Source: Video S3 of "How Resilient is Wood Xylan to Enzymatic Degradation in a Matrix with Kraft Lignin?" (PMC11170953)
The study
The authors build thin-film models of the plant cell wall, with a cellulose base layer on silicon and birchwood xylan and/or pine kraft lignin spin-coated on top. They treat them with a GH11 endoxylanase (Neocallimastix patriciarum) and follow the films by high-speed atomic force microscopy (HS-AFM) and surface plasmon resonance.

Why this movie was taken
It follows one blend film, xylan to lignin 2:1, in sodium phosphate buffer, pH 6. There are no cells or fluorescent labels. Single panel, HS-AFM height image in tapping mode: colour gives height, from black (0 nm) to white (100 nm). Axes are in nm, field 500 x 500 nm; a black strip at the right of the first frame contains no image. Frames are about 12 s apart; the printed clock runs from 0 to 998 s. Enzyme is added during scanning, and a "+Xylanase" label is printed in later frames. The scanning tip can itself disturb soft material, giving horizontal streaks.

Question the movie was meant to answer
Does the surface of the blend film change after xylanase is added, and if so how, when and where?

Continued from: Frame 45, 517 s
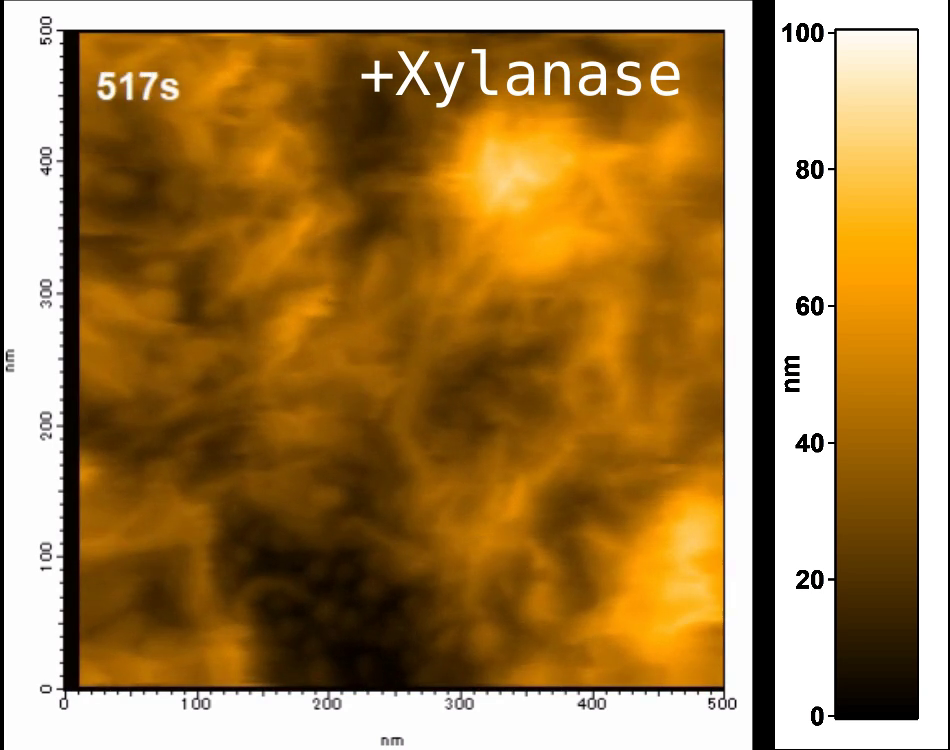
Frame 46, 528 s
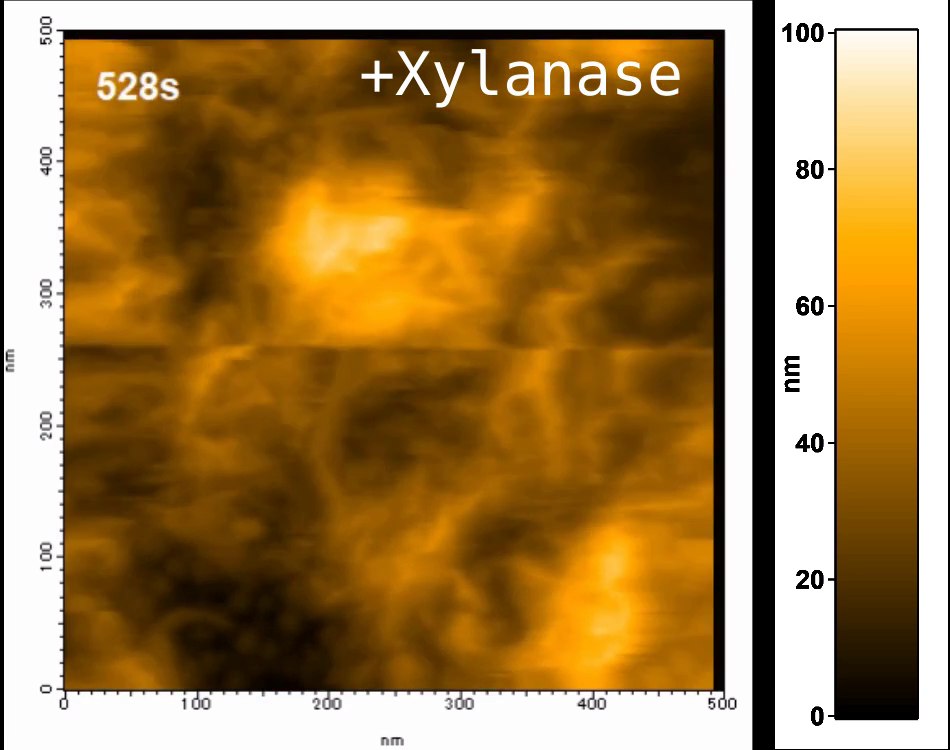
The blend itself does not visibly remodel between 517 and 528 s; the imaged area jumps across it. The main aggregate, still about 85–90 nm high, is displaced by roughly 130 nm, while the hollow, the ring-like ridge and the depression's grains, on the other side of one straight scan line, move only about 65–70 nm. Polymer flow or xylan loss would not split along a scan line, so the scanner shifted mid-frame.

The curved strand is distinct again, so its fading at 517 s was not thinning by xylanase. The border mass now shows its far flank falling to about 50 nm, which makes it a discrete aggregate like the first and confirms that its earlier size changes were mostly cropping.

The patch lost by 517 s has largely left the field, so whether enzyme keeps eroding it cannot be followed. Newly exposed matrix beyond the aggregate, as low as 15–25 nm, has no earlier reference and cannot be called digested.

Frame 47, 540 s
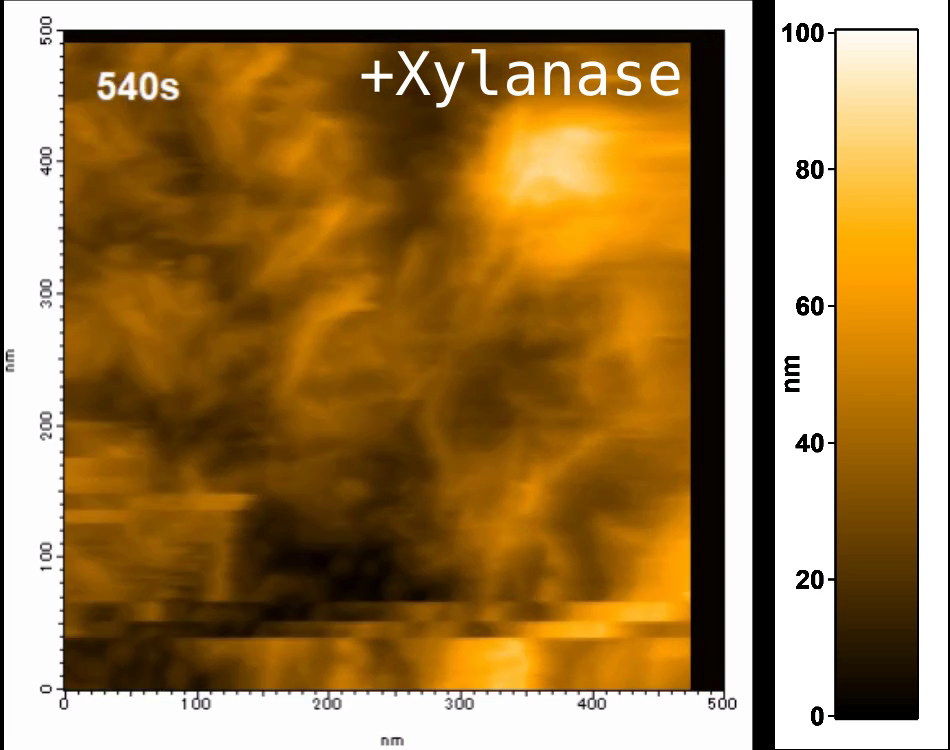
The blend shows no clear xylan loss between 528 and 540 s; the scanner jumps again and changes which part is measured. The main aggregate, still about 85–90 nm high, moves roughly 155 nm sideways, while the curved strand, ring-like ridge, hollow and grainy depression move about 60–80 nm and keep their forms. This unequal shift largely undoes the split at 528 s, supporting a scanner fault and not flowing polymer. A new offset along scan lines displaces the border mass, so its apparent change of place is not remodelling either.

The raised domain flanking the depression is more fully in view, at about 40–45 nm, with streaks and straight, scan-aligned margins. Xylanase may have softened it so that the tip drags it, but the scanner disturbance alone could cause this, and it cannot be securely matched to the patch lost earlier.

Fibre-like ridges newly in view beyond the strand have no earlier reference, so they cannot be called cellulose uncovered by digestion.

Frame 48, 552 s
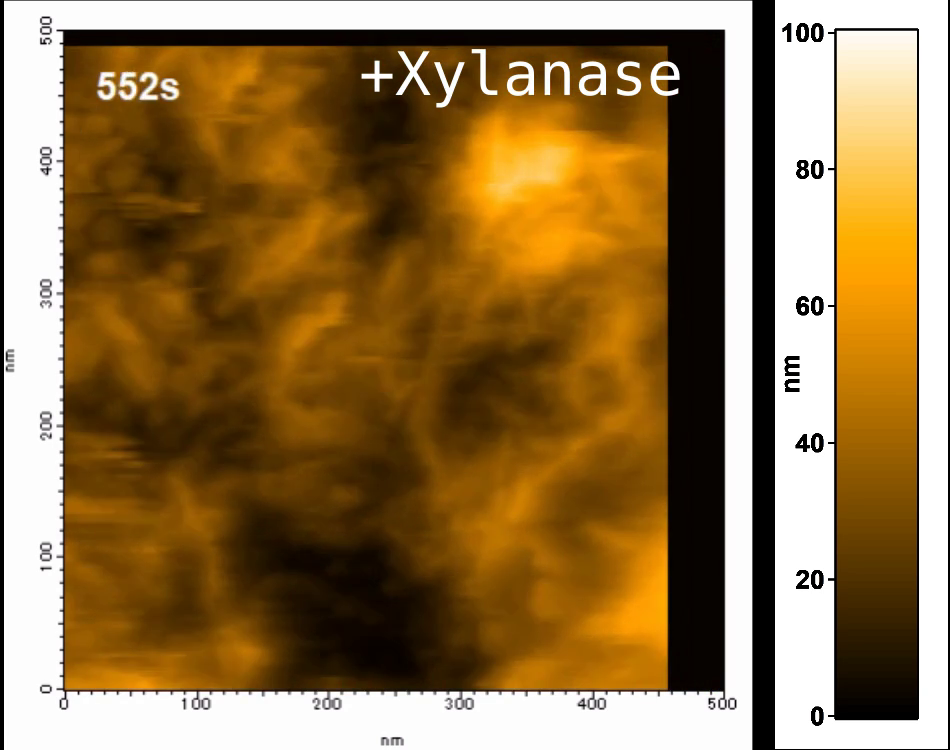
The blend comes back as one film at 552 s, and in places it now shows grains instead of smooth matrix. In the low ground beside the former ridges, on the far side of the film from the main aggregate, rounded bodies roughly 20–30 nm wide stand apart with dark gaps between them. This is the pattern expected if xylanase removes a xylan-rich filler and leaves uncut particles, possibly lignin-rich, though height cannot identify either polymer. The scanner jumps just before hide exactly when they appeared.

The border mass rejoins its earlier place and the depression is whole again, so the offsets at 540 s were a scanner fault and not moved polymer. The main aggregate falls to about 80 nm and much of the matrix by about 5 nm; because the depression's floor also reads lower, part of this is a height-reference shift, which also hides the depression's grains at the bottom of the scale.

The raised domain flanking the depression loses its straight margins, which were therefore mostly scanner artefact. The surface exposed by the earlier local loss has not recovered and reads about 31 nm, so that loss has lasted. Streaks there and among the new grains suggest soft material that the tip drags.

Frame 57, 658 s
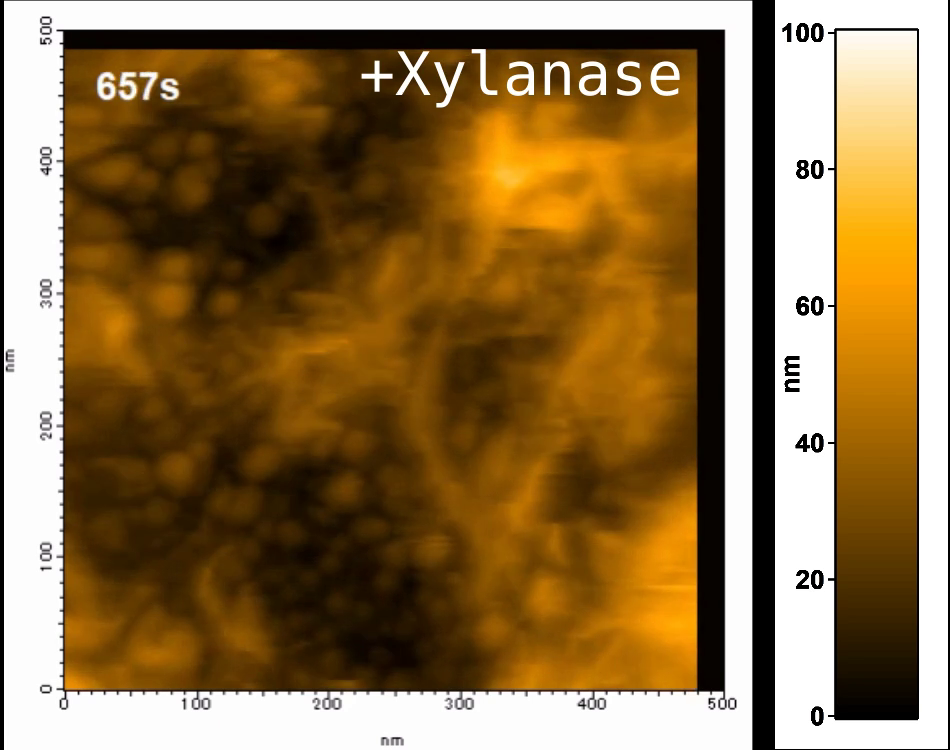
The blend is losing the material between its grains over a wide area, the strongest sign so far that xylanase can reach xylan here. The grains already apparent at 552 s become sharper and more numerous at 564–587 s, while a shallow pit with straight, scan-aligned edges opens in the ridge next to them. The ridged matrix between the grains and the main aggregate then fades, breaks into streaks at 599–622 s, and by 634 s has become a hollow about 5–15 nm high that persists at 658 s. The grainy depression also spreads into neighbouring matrix, and the aggregate drops to about 70–75 nm and becomes notched.

The matrix that becomes this hollow falls from about 30 to 12 nm while the depression's floor and most of the border mass change by only a few nanometres, and the grains keep their places, so a height-reference shift cannot explain the loss. Xylanase is probably cutting a xylan-rich filler, leaving lignin-rich grains, though height cannot prove composition. The streaks and the pit's straight edges suggest that the tip helps sweep away loosened material. The slow onset fits gradual weakening before detachment.

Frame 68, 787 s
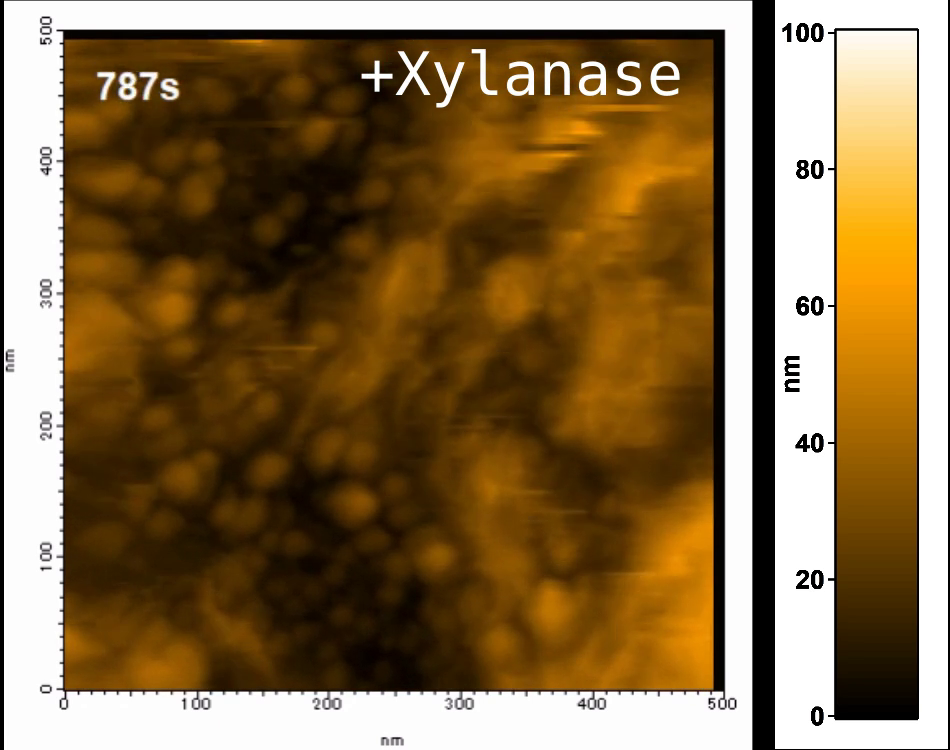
The blend's breakdown now reaches its largest structure: the main aggregate comes apart. Already notched at 658 s, it frays into streaks at 681 s, has a straight-edged hollow of about 25–30 nm through its centre by 693–704 s, and is reduced to streaked remnants by 787 s. A peak of about 85–90 nm at 740–763 s is small and brief, so it is probably loose material caught by the tip, not regrowth. The curved strand is still whole at 704 s but breaks up by 716–728 s, and the streaky central ridges thin until grains and an elongated body stand out.

Grains, a rounded domain inside the former ring and the broad ridge beside it hold their places, so loss remains selective. The border mass stays in place too, but its inner flank sinks from about 54 to 43 nm while the old depression's floor does not, so it is being worn down as well, only more slowly. Xylanase is probably cutting xylan that binds lignin-rich particles, with the tip sweeping away what loosens; the straight-edged hollow supports the tip's part. The early guess that the aggregate was lignin-rich now looks weaker, unless xylan held it together.

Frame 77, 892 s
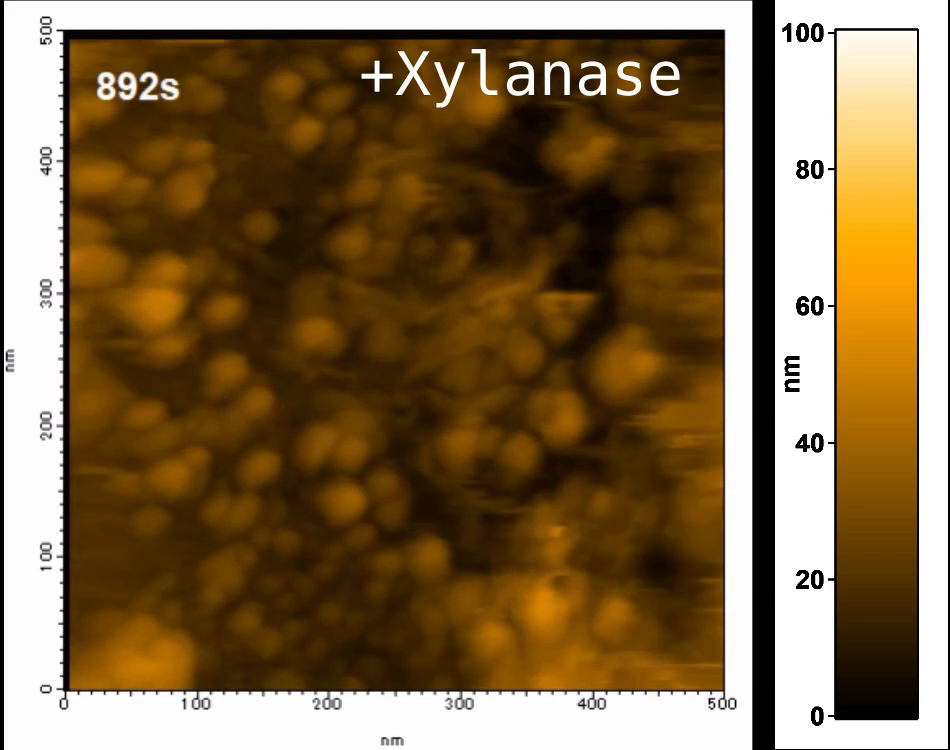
The blend's remaining ridged matrix is giving way, leaving a surface made mostly of separate grains. A steep ridge about 60 nm high, left beside the aggregate's remains at 798 s, is gone by 810 s, too fast for gradual thinning. A hollow beside the rounded domain deepens by 822 s, widens by 857 s and reaches about 0–5 nm by 892 s, as the adjoining broad ridge breaks up and a grain appears in its place. The elongated body persists to 845 s, then vanishes by about 857–869 s. The rounded domain streaks at 857 s and is gone by 892 s. The border mass holds near 55 nm to 857 s and then drops mostly to 25–35 nm, so its earlier survival was delay, not resistance.

Most grains stay put, consistent with xylanase cutting a xylan-rich binder around lignin-rich particles. Gradual thinning followed by abrupt loss suggests the network fails once enough links are cut. Streaks and a remnant with a straight, scan-aligned edge suggest the tip carries some pieces off.

The old grainy depression reads higher, more likely a height-reference shift than redeposition. Thin strands now exposed could be residual xylan or cellulose; height cannot decide.

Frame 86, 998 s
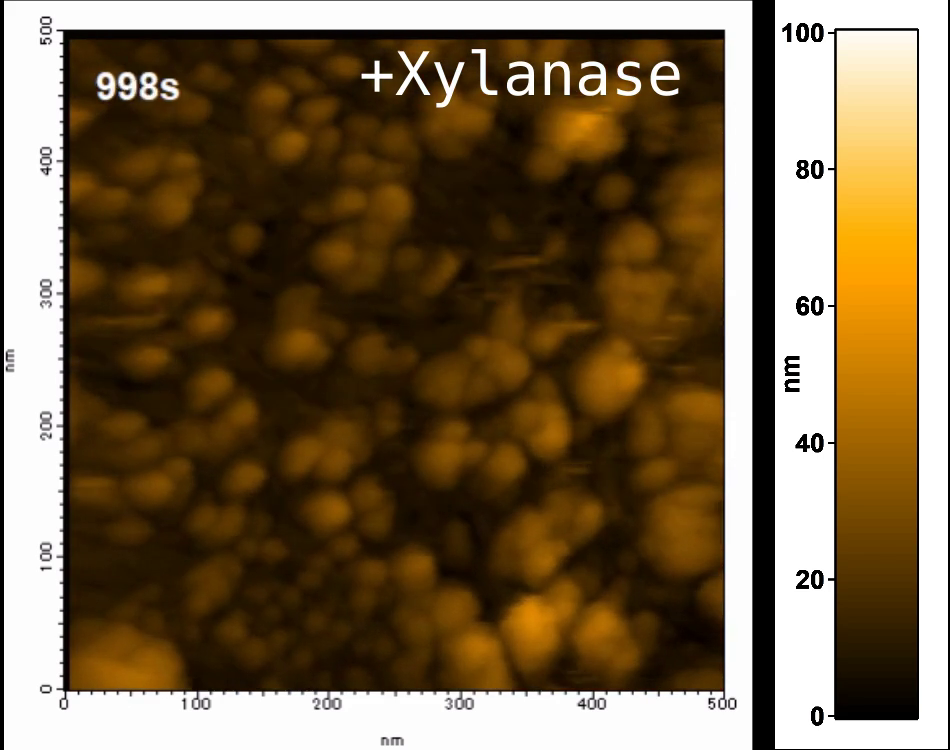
The blend finishes shedding its continuous matrix and settles into a bed of separate grains, so the readily removed material is probably nearly exhausted. By 916–939 s, the streaked sheet beside the tall grain cluster clears, leaving discrete grains, dark gaps and large rounded domains along the border. Thin strands break up by 928–939 s, which suits residual xylan better than uncut cellulose, although the tip could sweep away either.

Grains and gaps darken together between 939 and 951 s, which is mostly a height-reference shift; from 951 to 998 s most grains keep their shape and spacing. Two do not. One tall grain streaks at 928–939 s and has lost its top by 951 s. Another, beside the last deep gap, frays at 939–974 s and then stands up at 998 s as one of the tallest bodies in the field. Xylanase cannot build height, so loose material has probably been shifted or piled up by the tip, which shows how weakly some grains are anchored.

Overall, change is delayed, then selective: the filler goes and probably lignin-rich grains remain. Xylanase cutting an accessible xylan binder fits best. Tip wear alone is unlikely, because a companion xylan–lignin film without enzyme hardly changes over about 400 s of scanning, but the tip clearly helps remove what loosens.

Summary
This film models the plant cell wall: a xylan–lignin blend over cellulose, in which a GH11 xylanase can cut only xylan. Before enzyme, the blend formed a continuous ridged matrix with a tall aggregate, stable from 0 to 82 s. Tracking was disturbed from 94 s and lost at 117–129 s, around enzyme addition, and reliable relief returned by 153 s. The architecture then held to about 376 s. One raised patch beside the grainy depression frayed from 387 s and was lost by 517 s, while relief elsewhere flattened by roughly a tenth. Scanner jumps interrupted the view at 528–540 s. At 552 s separate grains were visible on the side away from the main aggregate, and by 634 s the ridges between them had become hollows. The main aggregate was notched by 658 s and reduced to remnants by 787 s; most remaining ridges and the border mass failed by 892–939 s. At 951–998 s a largely stable bed of separate grains remained, with a few loose grains still moving. Xylanase probably cut a xylan-rich binder until its network failed, leaving probably lignin-rich grains, with the tip helping to remove loosened material.

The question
Yes, the surface changes profoundly: the continuous matrix at 0, 153 and 376 s has become separate grains by 998 s. The change is delayed, with local loss at 387–517 s, grains emerging by 552 s, widespread loss to about 890 s and near-stability by 951–998 s. Loss crosses the film: first the patch beside the depression, then the low ridged ground away from the aggregate (half its eventual fall by about 560–590 s), then the aggregate (about 670–760 s), the central matrix and last the broad ridge and border mass (about 790–830 s), while many grains stay. The cause is only partly answered. Selective loss fits xylan hydrolysis, yet height cannot identify polymers, the pre-enzyme scan is brief and the addition period is blind. Companion films help: a xylan–lignin film scanned for about 400 s without enzyme hardly changed, and another blend film kept its ridges, with only gradual change, through about 940 s of scanning, then turned grainy within a few hundred seconds of its xylanase label. The tip alone is therefore an unlikely cause, but in the pure-xylan film it also drags soft material before enzyme is added, so removal probably needs both.

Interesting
First, about 270 s pass between the label and the first local loss, and about 435 s before grains are seen, and then the matrix collapses over a few minutes. Xylan links may be cut unseen until the network loses connectivity; the slow flattening of relief from about 400 s fits this. Slow adsorption is another possibility: for this type of xylanase, binding is described as the rate-limiting step, with thicker xylan films less accessible (PMC11898079). Confidence is moderate that the lag is real, low on its cause. Varying enzyme dose, with inactive-enzyme scans and measured release of xylo-oligosaccharides, would test this; comparing areas never scanned would isolate the tip's part.

Second, small grains are visible in the depression before the collapse and keep about the same size to 998 s, while some grains elsewhere are larger. Companion blend films also show grains in their low areas before or without enzyme. Xylan and lignin may have phase-separated during casting, with domain size depending on local thickness. Confidence is fairly high that grains predate digestion, low on composition. AFM-infrared mapping and varied blend ratios could test it.

Third, the tallest aggregate disintegrates, although height suggested resistant lignin. It may be lignin-rich particles held together by xylan, or weakly attached material swept off. Confidence is low. Mapping its chemistry before digestion, and repeating at lower tip force, would separate these.

